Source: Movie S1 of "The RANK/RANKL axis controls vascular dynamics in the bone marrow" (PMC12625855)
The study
The authors use intravital multiphoton microscopy of skull bone (calvaria) in living, isoflurane-anaesthetised mice to study the permeability of bone marrow vessels and the passage of blood cells across their walls, and test what the cytokine RANKL and its receptor RANK do there.

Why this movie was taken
It is part of the basic description of marrow vessels in untreated wild-type mice, before any RANKL treatment or surgery. Green is FITC-conjugated dextran, a fluorescent tracer injected into the bloodstream to show the blood vessels; green signal reports where the tracer is. Blue is bone. The dark areas are not labelled by any marker. Two panels side by side, each labelled with the size of the tracer: 70 kDa (left) and 2,000 kDa (right). The printed clock runs from 00 to 30 min; playback is 150 times real speed. Scale bar 50 µm in each panel.

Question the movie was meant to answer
Where is the injected dextran over 30 min, inside the vessels or in the surrounding marrow space, and does this depend on its molecular size?

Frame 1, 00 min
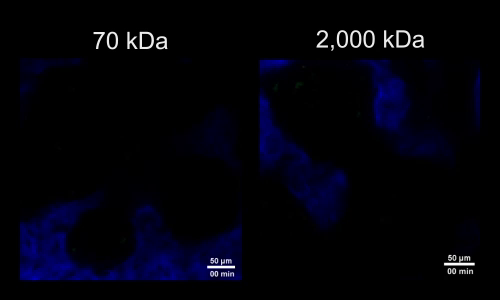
The skull bone encloses pockets of marrow, where blood-forming cells pack around a network of arterioles and wide, thin-walled sinusoids. In other work, marrow sinusoids have a single endothelial layer with a sparse basement membrane and are leakier than the arterioles; blood cells and plasma proteins cross this wall between bloodstream and marrow. The experiment probes that barrier with two inert tracers: 70 kDa dextran, similar to albumin in mass but wider in solution (hydrodynamic radius about 6.5 nm against 3.5 nm), and 2,000 kDa dextran, about four times wider again at 27 nm [PMC4368817]. If size-limited gaps or pores control passage, the smaller tracer should reach the marrow space sooner or in greater amount; if both stay in the vessels, the wall holds back both sizes; if both escape alike, the openings must be large or the transport unselective for size.

At 00 min the plasma carries no detectable tracer in either field, so this is the baseline. Bone outlines rounded, unlabelled marrow cavities, roughly 100 µm or more across, but the vessels inside them cannot yet be told from the surrounding blood-forming tissue. The few faint specks in the cavities do not trace any vessel and are probably autofluorescent cells, perhaps macrophages or granulocytes, rather than early leak.

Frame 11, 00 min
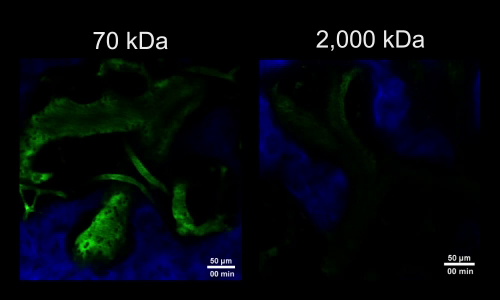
The bloodstream has just delivered the tracer, and at this first pass the vessel walls hold it in: plasma now outlines the vessels, while the marrow between them and the bone stays unlabelled. The 70 kDa dextran goes from undetectable to filling the network between successive images, as expected for carriage by flow. It marks wide, irregular channels, probably sinusoids, and slender, smooth ones that are probably arterioles or capillaries. In the rounded bone cavity it fills only a central vessel, leaving a dark rim of marrow.

Blood cells exclude dextran, so round gaps about 8 µm across inside the sinusoids are probably cells moving slowly enough to be resolved; streaks along the widest channel suggest faster-flowing cells, mostly red cells.

The 2,000 kDa dextran is also arriving and faintly shows a branching wide vessel. Its weaker signal probably reflects timing, dose or labelling, and says nothing yet about permeability.

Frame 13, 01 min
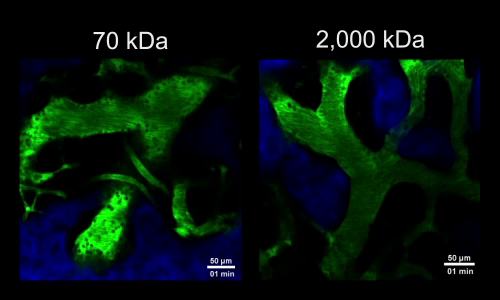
Tracer-laden blood now fills the sinusoids in both fields, and the walls still retain both dextran sizes: the surrounding marrow, including the rim around the vessel in the rounded bone cavity, remains dark. The 2,000 kDa tracer went from a faint trace to a full network between two successive images about 10 s apart, so its earlier weakness was mainly slightly later arrival. It first favoured one side of a wide vessel, and the 70 kDa field had a poorly labelled band inside a broad channel. Both are now filled, probably because labelled and unlabelled blood from different tributaries had run side by side in smooth, poorly mixing flow.

Brighter plasma makes the excluded blood cells clearer. Rounded gaps crowd the cavity vessel and some sinusoid margins, probably marking slower cells, while fine streaks in the wide trunks suggest faster flow. Rising signal inside vessels reflects tracer delivery, so a size difference in leakage cannot yet be judged.

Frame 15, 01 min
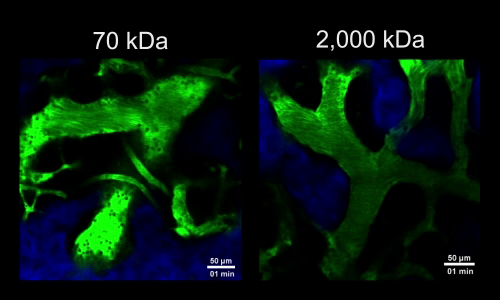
Both vessel beds still keep nearly all the tracer in the bloodstream, and plasma is still being loaded with dextran. In the 70 kDa field the signal rises by roughly half in ten seconds in the sinusoid trunk, in its wide upper end, in the slender vessels and in the loop near bone alike, as expected when blood carries more tracer to the whole network at once. The vessel of the rounded bone cavity gains less only because its signal is close to the upper limit of the display. The 2,000 kDa plasma gains less, mostly 10-20%. In the streaked trunk, passing red cells dilute the average plasma signal, so it stays dimmer than slow, cell-poor regions.

Most gaps in the cavity vessel have rearranged, so those cells are still moving. One gap at the margin of the large sinusoid stays in place, consistent with a leukocyte lingering at or adhering to the wall, though only two images show it.

Marrow around the slender vessels remains almost dark. The faint haze at the end of the cavity vessel was already there and probably comes from vessel lying out of focus, so it is not evidence of leakage.

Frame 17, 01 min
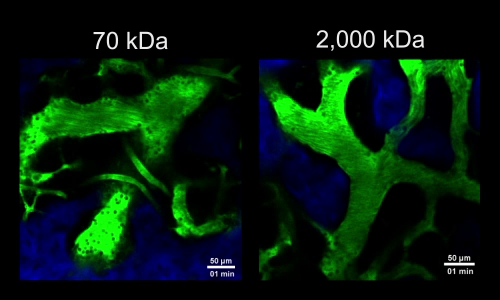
The 2,000 kDa tracer is still building up in the plasma, whereas the 70 kDa plasma has levelled off. The 2,000 kDa signal rises by about 55-95% in ten seconds, and by a similar proportion in the upper branches, the trunk, the side branch and the narrow tributary. A rise shared by the whole network means that a more concentrated part of the injected bolus has reached this field. The trunk beyond the junction was already less than half as bright as the upper branches and stays so in proportion, so its dimness probably reflects red-cell content or vessel depth rather than dilution by tracer-poor inflow. Fine streaks along the trunk show that blood is still moving.

The endothelium faces a higher dextran concentration, yet the marrow pockets between branches stay dark right up to sharp vessel edges, so no leak of the large tracer is detectable. In the 70 kDa field a barely detectable signal appears in marrow near the slender vessels and in the rim of the bone cavity while plasma no longer rises; it is still too faint to separate firmly from glare. In the cavity vessel, the cell-sized gaps have rearranged again and now spread through its centre, so those blood cells are slow but not stationary.

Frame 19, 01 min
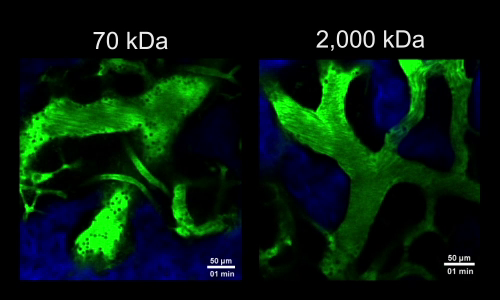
The 2,000 kDa dextran passes its first peak and is mixed into the circulating blood. Plasma signal falls by about 10-20% in the upper branches, trunk, side branch and lower vessels together, as expected when the leading bolus moves on; only the narrow tributary beside the bone still brightens slightly, so its blood probably arrives by a slower route. Where the streams meet, fine streaks converge and continue side by side, consistent with smooth flow and limited mixing. In the tributary one dark, cell-sized gap has shifted only about 4 µm in 30 s while streaks pass it, so that cell, probably a leukocyte, is held near the wall.

The dimming does not indicate leakage, because the marrow between the branches stays dark. In the 70 kDa field, plasma is steady but the marrow is no longer quite empty: a very faint, grainy signal keeps rising between the slender vessels and around the cavity vessel while bone remains free of it. This is probably the start of leakage, although it is close to the detection limit. In the cavity vessel, the excluded cells have regrouped toward the margins and lower end, leaving a cell-poor patch of plasma, so this slow blood keeps moving.

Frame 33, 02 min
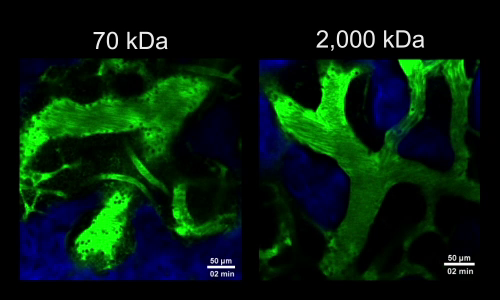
The 70 kDa dextran is crossing the vessel wall: its signal in the marrow more than doubles over this minute while plasma stays level, so glare from brighter vessels is an unlikely cause. Faint, speckled signal builds up between the wide sinusoid and the slender vessels, and around the cavity vessel, where the formerly dark rim is now lightly outlined out to the bone. The patchy texture suggests tracer seeping through thin fluid spaces between packed marrow cells that exclude it, although uptake by perivascular cells could contribute. In other work on calvarial marrow, 150 kDa dextran also began to enter the tissue as soon as it reached the vessels [PMC7736317].

The 2,000 kDa dextran remains almost wholly inside sharply edged vessels. One faint thread appears in the marrow pocket beside bone and brightens steadily, whereas the perfused vessels filled within about ten seconds. It may be a poorly perfused capillary or a narrow space being filled slowly. This early difference fits a size-selective wall, but the two fields may differ in dose and vessel type.

In the narrow tributary, the lingering cell moves about 10 µm in 70 s toward the wide sinusoid while blood streaks past. That pace fits a leukocyte crawling on the endothelium; T cells crawl at about 9 µm/min in resting kidney glomeruli [PMC5821889].

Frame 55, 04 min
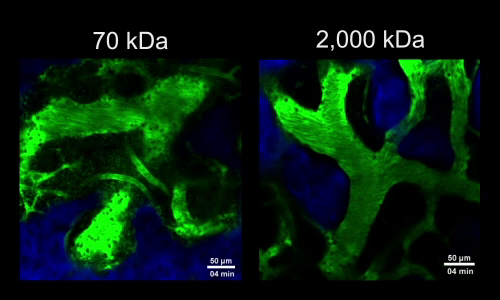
The 70 kDa dextran keeps crossing into the marrow, where its signal rises by about half over this interval at level plasma signal. The fine, speckled mesh fills in between the slender vessels and along the bone beside the branching capillaries. The fastest gain is a thin line along the bone surface of the rounded cavity, separated from the cavity vessel by a dark gap; it more than doubles, so tracer has crossed the marrow rim or runs along its edge, perhaps pooling in a fluid space against the bone. Vessel outlines hold still, so a focus shift does not explain this. The strip bordering the wide sinusoid stays among the darkest, so the tracer may enter largely from other vessels, including some out of plane, or the marrow there may be more tightly packed.

The 2,000 kDa dextran stays mostly inside its vessels, but a trace now shows outside them: very faint speckle rises in the pocket holding the thread and in the one between the two vessels beside bone, while bone and the other pockets stay nearly empty. Plasma did not rise to match. The thread also brightens gradually, which argues against a freely perfused capillary. Size-selective passage is favoured, but exclusion of the large tracer is not absolute.

The crawling cell in the tributary advances about 25 µm to its neck, at roughly 14 µm/min.

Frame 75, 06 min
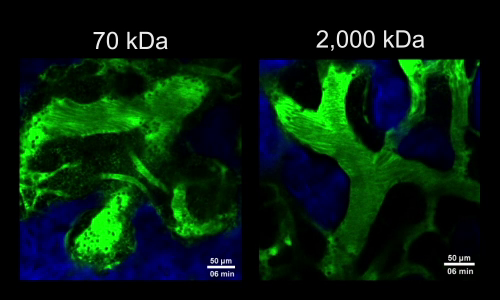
The 70 kDa dextran continues to seep into the marrow, more slowly than before: its signal rises by about a fifth over this interval between the slender vessels and inside the loop near the bone, and by nearly half along the bone surface of the cavity. Plasma stays brighter, so tracer still moves down a concentration gradient, probably along fluid spaces between packed cells, with the wall or that narrow route limiting the rate.

The 2,000 kDa dextran remains mostly confined, with most marrow pockets nearly dark up to the vessel edge. The very faint speckle in the two pockets beside bone grows by about half again, and the thread holds its level without spreading. Where the narrow tributary squeezes past bone into the wide sinusoid, streaks fan out with shifting angle and contrast, consistent with changing inflow spreading into a larger channel.

The crawling cell passes along the neck of the tributary and reaches its mouth, where it can no longer be followed. It has covered about 60 µm in five minutes, roughly 12 µm/min, always within the lumen. It is probably a patrolling or adherent leukocyte; it is not seen crossing the wall.

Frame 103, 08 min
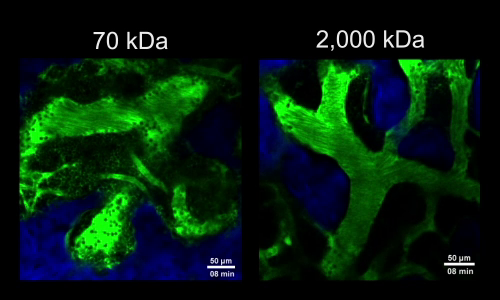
The walls still separate the two tracers by size, and leakage of the 70 kDa dextran is slowing. Its signal across the marrow gains only about a tenth over two minutes, chiefly in the rim and along the bone surface of the rounded cavity, while the mesh between the slender vessels approaches a level near one third of the plasma in the wide sinusoid. Narrow fluid spaces probably limit further spread, although slow drainage or uptake could also offset new entry.

The 2,000 kDa dextran shows much less escape, but its faint speckle in the two marrow pockets beside bone keeps increasing, with a few brighter specks in the pocket between the two vessels there. Bone beside equally bright vessels stays empty, so glare is unlikely. Slow leak, uptake by scattered cells, or a fraction of shorter dextran chains in the preparation could each explain it.

In the tributary beside bone, one round gap lingers at its bone-side margin for over a minute, shifting only a few micrometres between images while the surrounding streaks keep changing. It is probably a leukocyte crawling along the endothelium; it does not visibly cross the wall.

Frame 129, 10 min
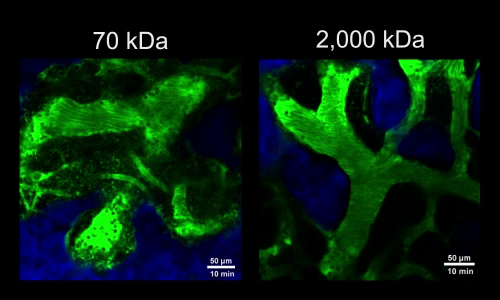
The 70 kDa dextran is still entering the marrow, but with small gains. Between the slender vessels and near the neck of the cavity vessel, its signal resolves into brighter dots and short arcs that partly outline unlabelled, cell-sized areas. This supports spread through thin fluid spaces between packed marrow cells. Dots that persist in place could be fluid-filled corners where cells meet, or tracer taken up by macrophages or other perivascular cells; the movie cannot separate these. The line along the bone surface of the cavity is now about 60% as bright as plasma in the wide sinusoid. Marrow bordering that sinusoid stays darkest, so the nearest large vessel is not an obvious dominant source.

The 2,000 kDa dextran remains mostly inside its vessels. Its speckle around the thread strengthens by nearly half, while the neighbouring pocket holds its level; both stay below about a tenth of plasma in the brightest branches.

In the upper side branch one cell-sized gap stays near the margin for about two minutes, moving about 12 µm, while streaks pass, so that cell is crawling or nearly arrested. Blood cells in the 70 kDa cavity vessel keep rearranging without any visible crossing.

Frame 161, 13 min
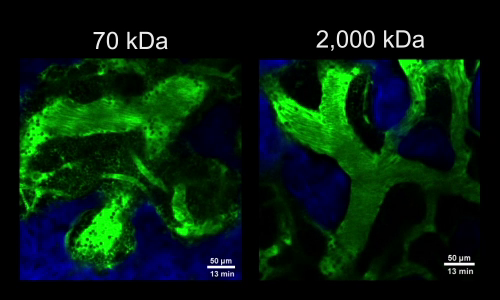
The 70 kDa dextran in the marrow has levelled off for now: its speckled mesh between the slender vessels persists but gains nothing clear over three minutes, and some dots look slightly weaker. Marrow signal remains below plasma, so entry is probably either very slow or offset by drainage or uptake. Dots that fade argue against steady accumulation in phagocytes, at least at those spots.

The clearer activity is inside the vessels. At the widened end of the large sinusoid, discrete round gaps keep changing position while the trunk stays finely streaked, consistent with blood slowing where the channel broadens. Excluded cells also keep rearranging through the neck of the cavity vessel, where a file of them appeared briefly and then dispersed; none visibly enters the marrow.

The 2,000 kDa dextran still flows through sharply bounded vessels, and its faint speckle in the two pockets beside bone gains only slightly, so the size difference holds.

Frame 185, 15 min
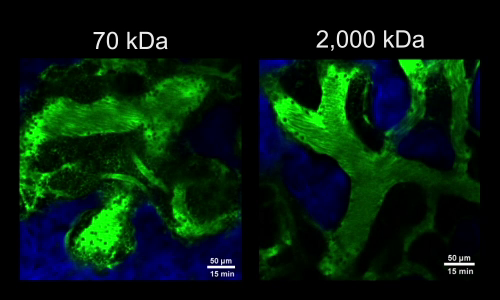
The vessel walls still sort the tracers by size, with no clear net change in leakage. The 70 kDa dextran keeps its faint mesh between the slender vessels and around the cavity vessel without a sustained gain. Slow entry is probably balanced by drainage or uptake, or is now too small to detect.

The 2,000 kDa dextran stays mostly in the blood; its faint speckle around the thread persists without a clear gain. Within the upper side branch, round gaps sit along both margins while mid-stream blood still blurs into streaks. Two along the lower margin can be followed: one slides about 12 µm in 70 s, and another then shifts only about 4 µm in 50 s. Cells carried by flow would be gone between images, so these are probably leukocytes crawling on or held by the endothelium; none visibly crosses. Where the two upper branches meet, a bright wedge of plasma waxes and wanes, probably because the cell-poor layers along their inner walls join there and vary with flow, rather than because tracer concentration is rising.

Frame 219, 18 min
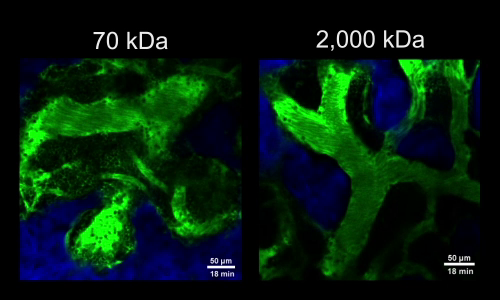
The walls keep sorting the tracers by size, and 70 kDa dextran may be creeping into the marrow again. Its dots and fine arcs between the slender vessels, and beside the cavity vessel, look slightly more distinct than at 15 min, but the gain is only a few per cent, barely above image-to-image variation. Plasma in the wide sinusoid stays about as bright as before, so the drive for leakage has not obviously run down. The slow build-up therefore more likely reflects a restrictive wall, limited fluid space between marrow cells, or removal that nearly matches entry.

The 2,000 kDa dextran remains mostly in the blood, with the same weak speckle in the pockets beside bone. Plasma streaks in the tributary beside bone strengthen and fade repeatedly, and the wedge between the upper branches flickers without a lasting trend, consistent with shifting red-cell content and flow.

In the 70 kDa cavity vessel, blood cells have again regrouped, leaving a cell-poor centre and gaps along the upper margins. This slow blood still circulates, and no cell visibly enters the marrow.

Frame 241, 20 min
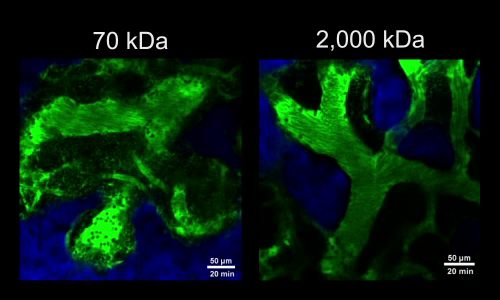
The walls keep sorting the tracers by size. The 70 kDa marrow signal edges up by a few per cent while plasma is level, so a very slow net entry may continue, though no single spot shows it convincingly. The 2,000 kDa dextran remains mostly in the blood, with its weak speckle in the pockets beside bone unchanged.

The clearest change is where the narrow tributary joins the wide sinusoid. A plasma-rich wedge, which has come and gone there before, again stands out at the tip of tissue between the two streams and tapers a short way into the trunk. It probably forms as the cell-poor layers lining the two inner walls merge, where smooth flow mixes little. Its sharp start at the junction and course within the lumen argue against a leak.

Cell-sized gaps come and go at the tributary mouth and along the upper side branch, and the cavity vessel refills with scattered cells. These probable leukocytes slow near walls, but none visibly crosses.

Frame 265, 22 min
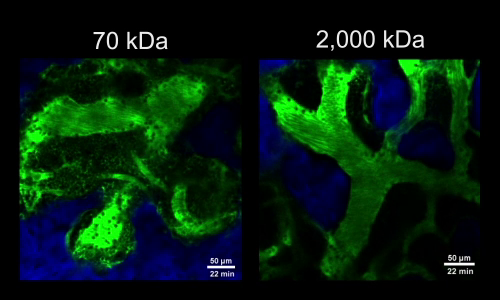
The walls continue to sort the tracers by size, while blood flow remains the most variable part of the system. In the 2,000 kDa field, the plasma-rich wedge below the narrow tributary fluctuates and then dims, and streaks at the mouth briefly curl before fanning out again. The wedge therefore depends on a shifting balance between the two inflows. The signal lost there does not reappear in the adjoining marrow, and the weak speckle in the pockets beside bone holds its level.

Round gaps come and go along both margins of the upper side branch while mid-stream blood stays streaked. These are probably leukocytes moving slowly near the wall; none visibly crosses.

The 70 kDa dextran now shows somewhat more distinct dots in the marrow between the wide sinusoid and slender vessels, and the signal averaged over the marrow rises by about 3%. This could be slow further entry or uptake by cells, but the nearby looped vessel also looks crisper, so a slight focus change may contribute. Cells in the cavity vessel have regrouped around a cell-poor patch of plasma.

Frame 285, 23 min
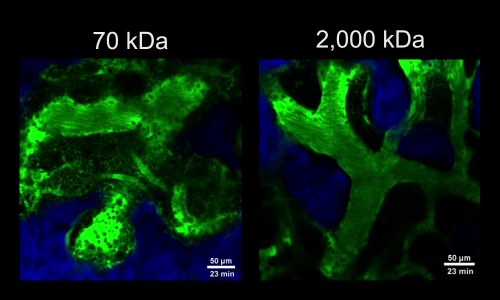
The walls still sort the tracers by size, and neither dextran clearly gains in the marrow. The 70 kDa mesh persists, but its dots between the wide sinusoid and the slender vessels are no more distinct than at 22 min. That sharpening may therefore have been partly focus or image-to-image variation rather than a new phase of entry.

Blood cells redistribute more clearly than the tracer does. In the 70 kDa cavity vessel, excluded cells refill the cell-poor plasma patch and extend into the neck, so this slow compartment keeps exchanging cells. The looped vessel changes from smoothly streaked to patchier, probably because its flow slowed or its cell content changed.

In the 2,000 kDa field, many round gaps appear and vanish along the upper branches within tens of seconds, while blood in mid-stream stays streaked. Most of these cells, probably leukocytes, therefore stay only briefly; with images ten seconds apart, rolling, crawling and passing out of the plane cannot be separated. None visibly crosses, and the weak speckle in the pockets beside bone is unchanged.

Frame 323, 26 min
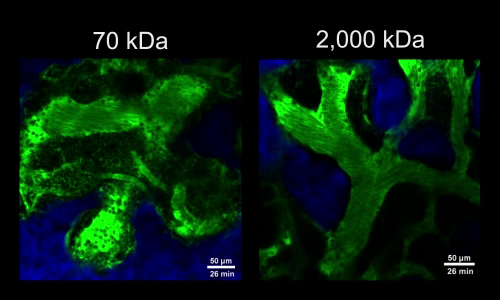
The walls still sort the tracers by size, and neither dextran shows a sustained gain in the marrow. The 70 kDa mesh keeps its dots in much the same places between the slender vessels, below plasma level, so entry is still probably slow or nearly matched by removal. The 2,000 kDa dextran shows only its weak, steady speckle in the pockets beside bone.

Blood flow changes more. At the widened end of the large 70 kDa sinusoid, several round gaps gather in the plasma-rich pocket and keep shifting while the adjoining trunk stays streaked, so cells are probably slowing in that wider, sheltered region. The single gap at the trunk's other end moves off, so that cell was not firmly attached. Cells also keep rearranging in the cavity vessel; none visibly enters the marrow.

In the 2,000 kDa field, the plasma wedge between the upper branches sharpens again, and streaks now curve smoothly between the side branch and the trunk, consistent with another shift in the balance of flow at the junction.

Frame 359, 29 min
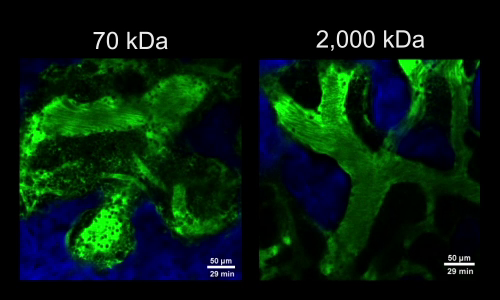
Near the end of the half hour the walls still sort the tracers by size. The 70 kDa dextran now forms coarser dots and short arcs between the slender vessels, and a few dots appear in the darker strip beside the wide sinusoid. The pattern changes fairly abruptly from about 27-28 min and then persists, yet the signal averaged over the marrow rises only about 3%, and the slender vessels also look slightly different in outline, so a small focus or tissue shift probably contributes. Slow further entry or uptake by marrow cells remains possible. Plasma is still brighter than the marrow.

The 2,000 kDa dextran stays mostly in the blood, with weak speckle in the two pockets beside bone and almost none in the others. The contrast supports size-selective passage, though one field per size cannot exclude differences in dose or vessel type.

Blood keeps moving. In the 70 kDa cavity vessel, cells spread back through the plasma-rich centre, and streaks curl along the scalloped upper margin of the wide sinusoid, suggesting locally disturbed flow. None visibly crosses the wall.

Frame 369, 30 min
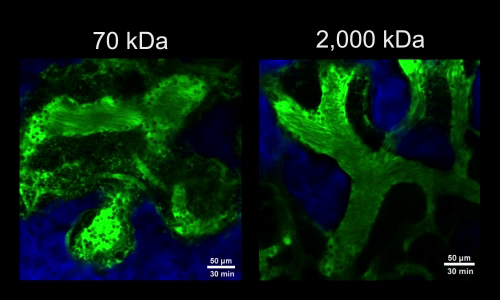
The walls finish the half hour still sorting the tracers by size, while blood cells collect in sheltered parts of both vessel beds. In the 70 kDa field, round gaps become more numerous late in this interval where the large sinusoid widens and turns beyond the trunk, and others regroup at its opposite end, yet the trunk between them stays streaked. Cells, probably including leukocytes, therefore seem to slow where the channel widens or branches, although a brief drop in flow could also make more of them resolvable. In the 2,000 kDa field, a small cluster likewise gathers in the plasma-rich wedge between the upper branches, where flow is probably slow. None visibly crosses the wall.

The 70 kDa marrow mesh does not clearly strengthen, so the coarser dots at 29 min were probably mostly a focus or tissue shift. Its earlier, sustained rise still supports leakage into the marrow. The 2,000 kDa speckle outside the vessels stays weak and confined mainly to the pockets beside bone, as expected if passage is strongly restricted by size, though one field per size cannot prove it.

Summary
Marrow blood flows through wide sinusoids and slender vessels whose endothelium separates plasma from packed blood-forming cells. Neither tracer was detectable at the start. Flow filled both networks within tens of seconds. From about 1.5 min, 70 kDa dextran appeared outside the vessels as a speckled mesh between the slender vessels and around the cavity vessel, and as a thin line along the cavity's bone surface. It rose quickly until roughly 8-10 min, levelled off, then crept up by less than a fifth to 30 min while plasma fell slightly; a coarser pattern near 28 min was probably mostly a focus or tissue shift. The mesh probably marks narrow fluid spaces between cells. It reached about a third of the plasma signal in the wide sinusoid, and the bone-surface line about 60%. The 2,000 kDa dextran stayed mostly in the blood, but very faint speckle grew from about 3-4 min in two marrow pockets beside bone. Meanwhile most blood cells streaked through the trunks, while some lingered at walls; one crawled about 60 µm along a tributary in five minutes. No cell visibly crossed a wall, but these unlabelled cells cannot be seen once in the dark marrow.

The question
Both dextrans stay most concentrated inside the vessels, but 70 kDa dextran also enters the marrow space, so retention appears to depend on size. At 01 min the marrow is nearly dark in both fields. By 10 min the 70 kDa mesh is plain, and it persists at 20 and 30 min. Averaged over the marrow, its signal ends near 18% of plasma, against about 5% for 2,000 kDa, which is concentrated in two pockets. Bone beside bright vessels stays empty, so glare does not explain either. The ratios are only relative because the display clips the darkest signal and one bright vessel saturates. The movie clearly shows where each tracer is within these fields, but only partly establishes that size is the cause: one field per size leaves vessel type, dose and detection sensitivity uncontrolled. It also does not show the route across the wall.

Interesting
1. The 70 kDa signal is uneven: marrow beside the wide sinusoid is among the darkest, while the bone surface of the cavity becomes one of the brightest places outside vessels over about ten minutes. Leakage may vary between vessel segments, or fluid may pool against bone where cells pack less tightly. The pattern is fairly sure, the cause uncertain. Three-dimensional imaging with arteriole, sinusoid and bone-lining-cell markers, plus bleaching of marrow tracer to measure refilling, could separate these.

2. Some blood cells stay on the wall while neighbouring blood streaks past; the best-followed one moved at about 12 µm/min, close to the 9 µm/min of T cells crawling in resting kidney glomeruli [PMC5821889]. Crawling is likely; cell identity and function are guesses. Labelled leukocytes and red cells, imaged faster than every ten seconds, would test this.

3. A weak 2,000 kDa speckle, and a thread that brightens over about ten minutes instead of filling at once, lie in the marrow beside bone. They could be rare large openings, transport through endothelial cells, uptake by perivascular cells, or shorter chains in the dextran preparation. The slow rise is clear, the cause is not. Size-checked dextran, both tracers in different labels in the same field, and macrophage and endothelial markers would help decide.

